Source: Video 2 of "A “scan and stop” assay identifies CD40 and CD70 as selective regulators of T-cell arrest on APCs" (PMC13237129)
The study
The authors use engineered CHO cells as minimal antigen-presenting cells, carrying a chosen peptide–MHC with or without a co-stimulatory ligand, and film how mouse T cells move over and interact with them.

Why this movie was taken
It is part of the basic validation of the assay, the cognate-antigen condition, to be compared with a film using non-cognate cells. Naïve OT-II CD4 T cells (cyan, CellTracker Blue) were placed on a CHO monolayer and left to settle for about 15 min before filming. Magenta marks CHO cells expressing the single-chain ovalbumin peptide–MHC-II (co-expressed with the far-red protein iRFP713). They are mixed about 1:15 with unlabelled non-activating CHO cells, so the dark areas are expected to hold unseen cells. No co-stimulatory ligand is described for this condition. Single panel, live epifluorescence, 40x, scale bar 10 µm, 91 frames. The caption and methods state 90 min at 1 frame/min, but the printed clock runs from 0 to about 10 min (about 6.7 s per frame if even); the true interval is therefore unsure.

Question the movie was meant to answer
How do naïve CD4 T cells move and behave around CHO cells presenting their cognate antigen?

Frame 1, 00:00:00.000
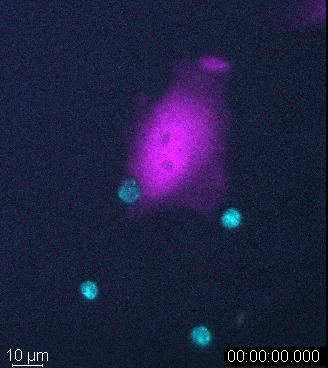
The system is a stripped-down antigen encounter. Naïve OT-II CD4 T cells, whose receptor recognises an ovalbumin peptide on MHC-II, sit on a CHO monolayer in which only about one cell in sixteen displays that ligand. In lymph nodes, naïve T cells crawl and scan antigen-presenting cells; enough receptor engagement typically raises calcium, slows the cell, strengthens integrin adhesion and remodels actin into a stable synapse or a moving contact. The film asks how much of this cognate peptide–MHC can drive here without an added co-stimulatory ligand.

One presenting cell is well spread, with thin, dim margins around a thick body. Its soluble iRFP713 marks a cell co-expressing the ligand, not where peptide–MHC lies on its surface; the two dark spots are probably nucleoli that exclude it. Of four T cells, one overlaps the presenting cell's edge, another lies just off a thin corner, and two sit well away, presumably on unseen non-activating cells. All are compact and nearly round, about 6–7 µm across, without an obvious leading edge or uropod. The cell at the edge is dimmer and slightly larger, perhaps from early flattening, but dye loading or focus could explain this. Overlap alone does not show receptor engagement, and contact could have begun during settling.

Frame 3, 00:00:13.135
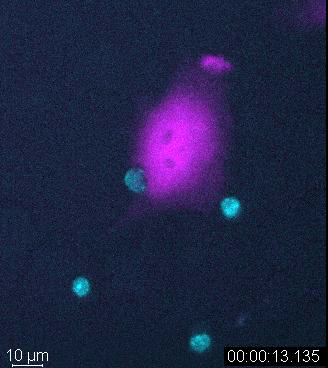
The T cells are motile and have not arrested, including the one on the presenting cell. That cell slides about 4 µm along the flank of the thick body, lengthening along the edge midway and then rounding up with a flattened or notched side toward the CHO cell. This suggests a mobile, deforming contact rather than a fixed synapse, though the overlapping iRFP713 signal may exaggerate the notch. The neighbour off the corner moves about 3.5 µm alongside the presenting cell's margin, and the two distant cells shift 2–3 µm in differing directions, so a common drift cannot explain it. With this little difference between them, antigen-dependent slowing is not evident.

The presenting cell also remodels, extending a thin process from the corner next to the contacting T cell while its opposite margin thins. Several micrometres of CHO protrusion in 13 s would be surprisingly fast, so the stated 1 frame/min seems likelier. T cell speeds would then be roughly 1–2 µm/min, against 10–19 by the clock.

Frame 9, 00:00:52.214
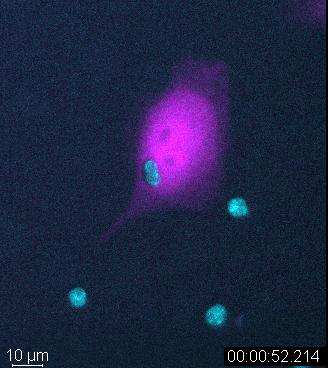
The T cell on the presenting cell has moved from its flank to lie within its outline, changing contact shape as it goes. It creeps inward about 6 µm and stays broad at first, then narrows abruptly between two consecutive frames into an oval of roughly 8 by 4–5 µm. It keeps that shape while barely advancing. A dark rim along its outer side suggests displaced CHO cytoplasm, so the T cell is probably indenting the presenting cell or squeezing beneath its margin; epifluorescence cannot tell which. The narrowing could therefore be actin-driven polarisation or physical confinement, and neither proves receptor signalling.

Antigen-specific arrest is still unproven: the off-corner cell wanders back and forth for a net 2–3 µm and one distant cell moves 3–4 µm, though the other covers about 10 µm, mostly early. The presenting cell's thick far margin, probably a ruffle or fold, flattens into a thin lamella while its opposite process lengthens and tapers.

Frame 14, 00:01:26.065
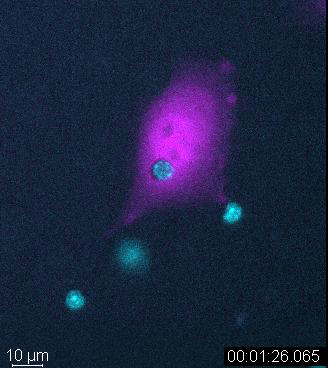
The contacting T cell turns in place rather than leaving: its oval bends, reorients crosswise, then rounds to about 7 µm while its centre moves only 3–4 µm deeper within the presenting cell's outline. Rounding weakens the idea of lasting polarisation or tight confinement, and the persistent dark rim still fits indentation. Low displacement is consistent with antigen engagement but does not establish it.

One distant cell does the opposite: after a pause it crawls roughly 9 µm per frame along a smooth arc, about 34 µm in all, somewhat elongated along its path. Such steps would mean about 80 µm/min by the clock, but a normal T cell speed of 9 µm/min at 1 frame/min, strengthening that reading. Its final blur puts it out of focus, perhaps climbing an unseen CHO cell or detaching. The other distant cell makes only an out-and-back excursion, so slow movement is not unique to antigen contact.

The presenting cell's margin develops knots, probably ruffles or small blebs, and its long process thins distally. A new corner spike reaches the neighbouring T cell, perhaps an adhesive tether or simply a retraction fibre.

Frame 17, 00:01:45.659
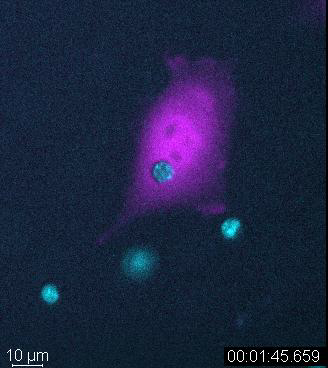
The T cell on the presenting cell has nearly stopped, staying round at about 7 µm and moving less than 1 µm, while the other three keep shifting. This is the clearest sign so far of arrest on the presenting cell. It fits receptor-triggered adhesion, but trapping in the CHO indentation remains possible, and one cell without a calcium or synapse readout cannot separate them.

The formerly hesitant distant cell now crawls steadily at 3–4 µm per frame, about 8 µm net, so its earlier slowness was a pause. The fast crawler has lost its directed run and shifts only 2–4 µm per frame. It stays blurred but in place, so it is probably loosely attached or perched on an unseen CHO cell.

The corner neighbour swings 4–5 µm away, back and away again as the nearby spike gives way to a broad ruffle, so any tether was weak. The presenting cell also gains a new protrusion at its far end, its margin remodelling while its body stays put.

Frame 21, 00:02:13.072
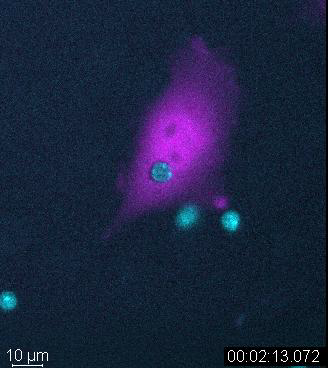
The T cell on the presenting cell remains arrested: it stays round and moves less than 1 µm. This strengthens the case for stable adhesion but cannot exclude trapping.

The blurred T cell resumes directed migration. After two small shifts it elongates along its path, advances about 8 and then 15 µm per frame, and ends beside the presenting cell's lower margin, coming partly back into focus. It was therefore still adherent and motile, not detaching. Fifteen micrometres per minute is a plausible peak for a naïve T cell, whereas the clock would imply about 140. Its approach may be chance; membrane-bound peptide–MHC would not attract it at a distance.

The corner neighbour now barely moves beside a rounded CHO knob, probably a bleb or ruffle, which could be early engagement or a pause. The other distant cell leaves at 2–6 µm per frame, heading away from the presenting cell.

The presenting cell's far lamella advances about 6 µm and tapers to a point, while its opposite process shortens slightly.

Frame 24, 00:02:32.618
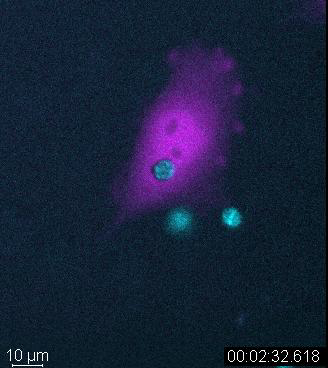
The T cell on the presenting cell now looks anchored to it rather than merely slow. It stays round at about 7 µm and shifts only about 1 µm, in step with the presenting cell's nucleoli, so its position relative to the nucleus hardly changes. Either firm adhesion or trapping in the indentation, whose dark rim persists, would carry it along in this way.

Nearness to the presenting cell does not hold the other T cells. The blurred cell creeps about 3 µm along and slightly away from the margin in 1–2 µm steps, drifting further out of focus. The corner neighbour resumes shifting, by 1.5–3 µm per frame for little net gain, while the knob beside it withdraws. Its earlier stillness was therefore probably a pause. The distant cell leaves the field.

The presenting cell's pointed far end bears a knob, then retracts about 3 µm into a blunt edge with several more, probably ruffles or blebs driven by local contraction.

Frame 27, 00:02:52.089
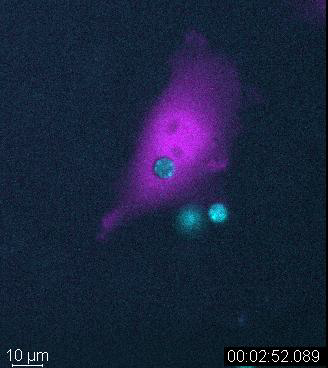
Arrest remains confined to the T cell on the presenting cell: it stays round, moves less than 1 µm and keeps its place beside the nucleoli. This persistence favours firm attachment, though without a signalling readout trapping remains possible.

The two T cells beside the lower margin keep crawling. The blurred one elongates and backs away about 7 µm, coming briefly into better focus, then rounds, blurs and returns in 4–5 µm steps. Such a reversal indicates unstable polarity, perhaps while it climbs over unseen CHO surfaces. The corner neighbour moves about 5 µm toward it, mostly late, bringing their centres from 17 to under 10 µm apart; converging along the same margin is probably chance. A further T cell, showing only as a sliver at the field edge far from antigen, slides about 13 µm, so T cells elsewhere stay motile while the contacting one holds still.

The presenting cell's edge knobs disappear as its far end extends a blunt tip. The lamella beside its opposite process retracts, and that process thickens into a bulb, probably as cytoplasm redistributes; a flank fold also forms.

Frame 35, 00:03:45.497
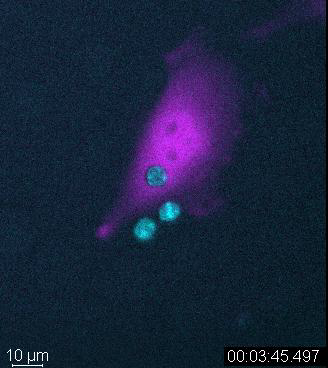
The T cell on the presenting cell stays confined but is no longer fixed. After several still frames it moves nearly 4 µm toward the tapered process. The nearer nucleolus shifts about 2 µm the same way while the farther one barely moves, so the nucleus probably turns or deforms rather than travelling, and the gap between T cell and nearer nucleolus widens by a bit under 2 µm. This modifies the earlier idea of an anchored cell: attachment is probably strong but able to slip, though flow of the CHO cortex beneath it could also carry it.

Both T cells at the lower margin crawl toward the presenting cell's tapered process. The formerly blurred one comes into focus, elongates, covers about 15 µm at up to 4–5 µm per frame, then rounds and pauses. The other backs off about 3 µm, reverses, then advances about 8 µm in one frame and follows at 3–5 µm per frame. Shared guidance by the CHO margin is plausible, but neither has arrested.

The presenting cell extends a ruffle where that second T cell had been, while its process shortens into a bulb. A second iRFP713-positive cell extends a process about 17 µm into view.

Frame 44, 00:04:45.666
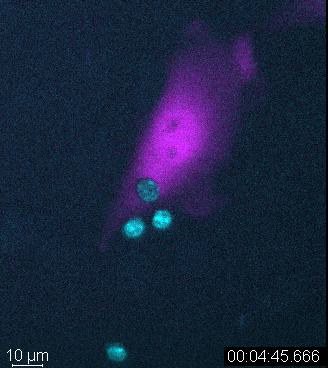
The T cell on the presenting cell has switched from confinement to slow, persistent creeping, so its arrest was temporary. It moves about 5 µm toward the tapered process in steps of 1 µm or less, while the nucleoli shift about 1 µm the other way, widening the gap to the nearer one by roughly 6 µm. It stays round, and the dark rim travels with it, which weakens trapping in a fixed dent. Cortical flow usually runs toward the nucleus, so slow crawling with continued contact is likelier, though CHO shape change could contribute.

The leading T cell beside the margin probes the process, stretching into a pinched, two-lobed shape over it, then recoils about 3 µm by the next frame: a brief contact without capture. Its companion creeps about 3.5 µm, both remaining separate and motile. Another T cell enters the field.

The presenting cell's terminal bulb disperses as the process lengthens into a thin taper, and a thick ruffle builds at its far shoulder while the second presenting cell's process retracts.

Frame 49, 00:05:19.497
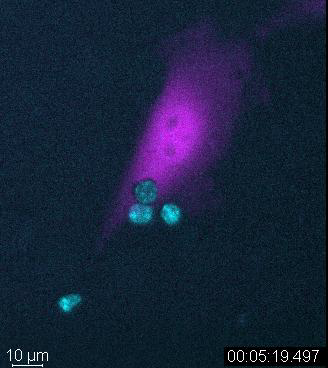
A second T cell now engages the presenting cell, while the first has nearly stopped again. The probing cell returns rather than giving up: it elongates toward the base of the tapered process, blurs as if changing height, then sharpens within the thin margin, about 5 µm from its start. It ends broad and two-lobed, against the first T cell. It also dims as it overlaps the iRFP713 signal, so the first cell's dimness probably reflects position or flattening more than dye loading. Whether it has been captured is too early to say.

The first T cell shifts under 1 µm, so its creeping was an episode in a stop-and-go contact. The companion moves about 3.5 µm beside the margin without entering.

The newcomer, away from iRFP713-positive cells, runs 6–8 µm per frame for three frames, then slows, ending with a narrow trailing lobe, probably a uropod. This contrast fits contact-dependent slowing, though earlier pauses off antigen urge caution.

The presenting cell's shoulder ruffle flattens into thin lamella.

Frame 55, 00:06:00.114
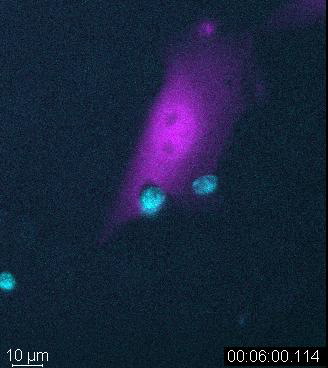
The presenting cell now holds two T cells at one site, the second crawling onto the first instead of spreading beside it. The first shifts only 1–2 µm while the second advances about 4–5 µm in small steps, until they merge into one bright outline of about 8 by 9 µm. Summed epifluorescence explains the brightness better than fusion, and the dark gap in iRFP713 that persists at that site suggests the first cell is still there. The newcomer makes no gap of its own: iRFP713 shows through it as strongly as through the margin around it, and the stack blurs, so it probably rides on top. Shared adhesion to antigen could hold both, but so could crowding.

The companion shows that contact need not arrest a T cell: after a brief reversal it crawls 2–3 µm per frame onto the presenting cell's thin flank, about 14 µm net, without stopping. The lamella's iRFP713 also shows through it undiminished, so it too probably lies over the CHO cell. Overlap and displacement are therefore separate states here, and only the first cell has reached the second. Off antigen, the earlier newcomer alternates runs and pauses, stretching into two lobes before reaching the field edge.

The presenting cell's far margin gathers into a compact knob, probably a ruffle or bleb.

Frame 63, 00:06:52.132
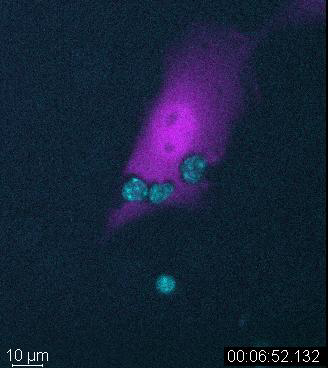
The two later T cells now switch from overlying the presenting cell to displacing it, so all three sit in dark gaps in its iRFP713. The change takes only a few frames. The companion still lets iRFP713 through at first, then hugs the margin as a dark gap opens around it; it turns inward about 6 µm, broadens to 8–9 µm and ends with iRFP713 inside its outline at about a quarter of the level around it. The stacked pair comes apart in the same frames: a bright, compact cell, probably the second arrival, moves to the opposite flank, while its dimmer, two-lobed neighbour stays behind, their centres ending about 8–9 µm apart within one shared gap. A dark notch opens in the CHO margin beside the compact cell before its dye fills it. A thin, dye-poor T cell protrusion may push it open, or the CHO edge may retract there first.

The compact cell and the companion both dim as they broaden, and their texture sharpens. That fits flattening close to the substrate, but the companion's summed dye also falls by about a quarter, so flattening alone may not explain it. They are indenting the CHO cell deeply or wedging beneath it. Receptor-driven spreading fits, but squeezing would look similar.

A new T cell appears blurred, sharpens within a frame after shifting about 10 µm, then nearly stops off antigen; it may have settled from above.

The presenting cell's far knob flattens, and its lamella meets the second presenting cell's process.

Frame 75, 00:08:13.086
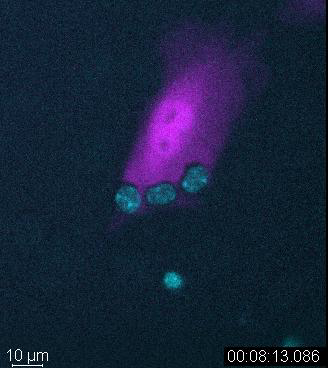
The presenting cell retains all three T cells, but as mobile contacts rather than fixed synapses. The companion crawls about 6–7 µm toward the middle cell, broadens, then backs off about 5 µm. The cell on the opposite flank narrows to an oval, rounds again and shifts about 4 µm outward. The middle cell, probably the first arrival, strays about 2 µm and returns, for under 1 µm net, but widens from about 8 to 10 µm and dims. Its summed dye falls little, so it is mostly flattening. Widening without net displacement favours active spreading, though wedging beneath the CHO margin could do the same.

The T cells end as a spaced row, with iRFP713-positive cytoplasm between them and dark rims on their nuclear side. The presenting cell's margin beyond them thins and its tapered process shrinks, probably by retraction, so they now sit at its edge without leaving. That favours adhesion over simple trapping.

The off-antigen T cell stays compact, at about 6 µm, shifting only 2–3 µm net: slowness is not specific to antigen here, whereas spreading may be. Another T cell enters, drifts along the field edge and blurs. The second presenting cell withdraws its process.

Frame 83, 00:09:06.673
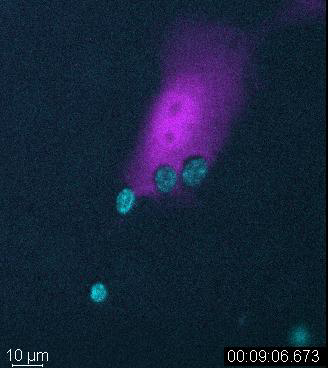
The clearest contrast yet between antigen-bearing and other surfaces appears now: all three contacting T cells stay with the presenting cell, while the compact off-antigen T cell ends its pause and crawls about 24 µm net along an arc, in uneven bursts. Its slowness was therefore temporary.

The presenting cell shifts its nucleoli about 3–4 µm away from the T cells while its tapered process almost vanishes. The middle T cell follows about 5 µm inward, turning its long axis toward the nucleus; about 2 µm of this is gain on the nucleoli, so carriage and crawling probably both contribute. The companion moves in about 5 µm, then half back. The opposite-flank cell barely moves but narrows to a bright oval as iRFP713-positive cytoplasm withdraws from around it. It briefly points toward the remaining CHO edge, suggesting a surviving adhesion under tension. Its brightening supports dimness reflecting flattening or overlap, not dye loading. Prolonged association favours antigen-dependent retention but does not show signalling.

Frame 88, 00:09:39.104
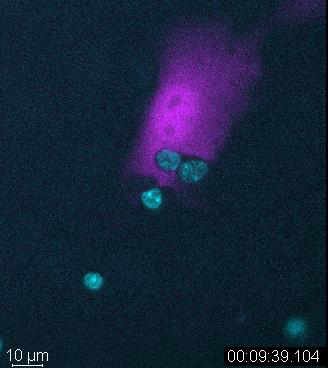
The presenting cell keeps its three T cells without immobilising them. The bright opposite-flank cell puts out a dim lobe along the CHO edge, then rounds up and travels the same way, about 8–9 µm net. It covers most of this at 3–4 µm per frame, then slows beside a new tongue of iRFP713-positive cytoplasm. The CHO corner stays pointed toward this cell until it moves on and then blunts, consistent with an adhesion that was pulled and released, though spontaneous retraction would look similar.

The middle cell moves about 6 µm inward as the nucleoli shift 2–3 µm the same way, so it probably still crawls as well as being carried. The companion barely moves, and the two now almost touch, both still displacing iRFP713.

The off-antigen T cell ends its run, wandering in steps of up to 5 µm for about 4 µm net. The flank cell, now at the CHO edge and compact again, moves as fast as a T cell off antigen, whereas the companion in its gap is nearly still. Slowing thus seems to go with being embedded in the presenting cell rather than with touching its edge, though the middle cell shows that embedded cells can still travel. Whether receptor signalling maintains the association remains unproven.

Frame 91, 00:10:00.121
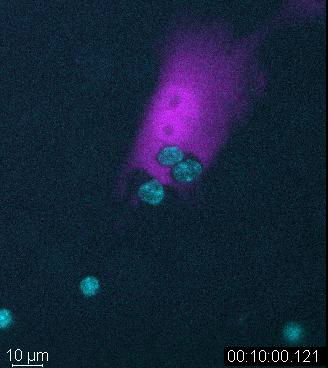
The presenting cell ends the film still holding its three T cells, which settle closer together instead of dispersing. The flank cell reverses, coming about 2 µm back toward the presenting cell; in the last frame it broadens from about 7 to 8 µm and dims. Dimming on renewed contact again favours flattening or being covered, and its return shows that the earlier pulled corner did not mark its departure. Thin iRFP713-positive margin reappears around a dark gap wider than the cell itself. Part of that gap holds almost no T-cell dye, so either a thin, dye-poor protrusion fills it or the CHO margin is closing around an empty space.

The middle cell moves about 1.5 µm inward while the nucleoli barely shift, so it is probably crawling. The companion slides about 2 µm against it; their contact could be crowding.

The off-antigen T cell wavers in 1.5–3 µm steps, and a newcomer slows after moving about 9 µm along the field edge, so a brief slow spell remains nonspecific. What this film supports is prolonged, mobile association with the antigen-bearing cell, with displacement of its cytoplasm and spreading. Attributing that to receptor signalling needs a matched non-cognate comparison and a calcium or synapse readout.

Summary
CHO cells displaying ovalbumin peptide–MHC-II give OT-II T cells a receptor ligand. In other systems, enough engagement slows T cells and strengthens adhesion; neither signalling nor a synapse is measured here.

At 0:00 one T cell overlaps the presenting cell's edge, already in a dark gap in its iRFP713. It moves inside the outline, nearly stops by 1:45, slips by 3:45 and creeps by 4:45. T cells elsewhere alternate directed runs with pauses. A second T cell probes the tapered process at about 4:07, recoils, then enters the thin margin by 5:19; a third crawls on by about 6:00. Both at first lie over the CHO cell, with iRFP713 showing through. By 6:52 all three displace its cytoplasm. They keep shifting, broadening and rounding, yet remain associated at 10:00.

The presenting cell meanwhile ruffles, loses its process and moves its nucleus away from the T cells. Times follow the printed clock, but frames were probably 1 min apart: the clock returns to a whole minute every ninth frame, as if stamping several exposures per time point, and per-frame T cell steps match those of the non-cognate film, whose clock reads 1 frame/min.

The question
Partly answered. T cells scan by stop-and-go crawling, and those that embed in the antigen-bearing cell tend to stay, broaden and slow without permanent arrest. Embedded cells move about 0.8 µm per frame (median), against about 2.2 for cells well away. The first stays for the whole film (about 90 min at 1 frame/min), the others for its last third. Capture is not automatic: neighbours lingered beside the margin, and the second cell recoiled at 4:13. In the non-cognate film T cells step about 2.2 µm/min; one rests against a CHO margin for about 16 min, then leaves, and none is seen embedded. Margin contact is therefore nonspecific, whereas embedding may need antigen. That film uses CD8 cells and another peptide–MHC, and both show few presenting cells, so the difference is suggestive. Lasting but mobile contact has a precedent: naïve human CD8 T cells stayed over 3 h on stimulatory spots while still moving (PMC5775504).

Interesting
1. T cells leave dark gaps in iRFP713, and the later two switch from overlying to displacing within a few frames (about 6:13–6:45). Displacement is fairly certain; whether they indent the CHO cell from above or wedge beneath it is not. In a companion confocal film, with different T cells, a hole also opens in CD40-GFP signal on the CHO cell, so membrane as well as cytoplasm can be displaced. Confocal z-stacks here, with matched non-cognate CHO cells, would tell.

2. T cells broaden and dim on the presenting cell: about 8–9 µm at 6:52, against 6–7 µm off it. The flank cell's summed dye stays constant as it narrows again, fitting flattening, but the companion's falls by about a quarter as it embeds. Confidence is moderate for flattening, low for its cause. Three-dimensional volume, F-actin imaging and MHC-II or LFA-1 blockade would separate spreading, squeezing and optical effects.

3. The presenting cell's nucleoli shift roughly 12 µm away from the T cell side over the film, as its process there disappears. T cells might provoke retraction, or collect at the rear of a CHO cell already migrating. Non-cognate CHO cells also reshape markedly without embedded T cells, so confidence in a causal link is low. CHO displacement with and without T cells, and traction-force imaging, would test it.

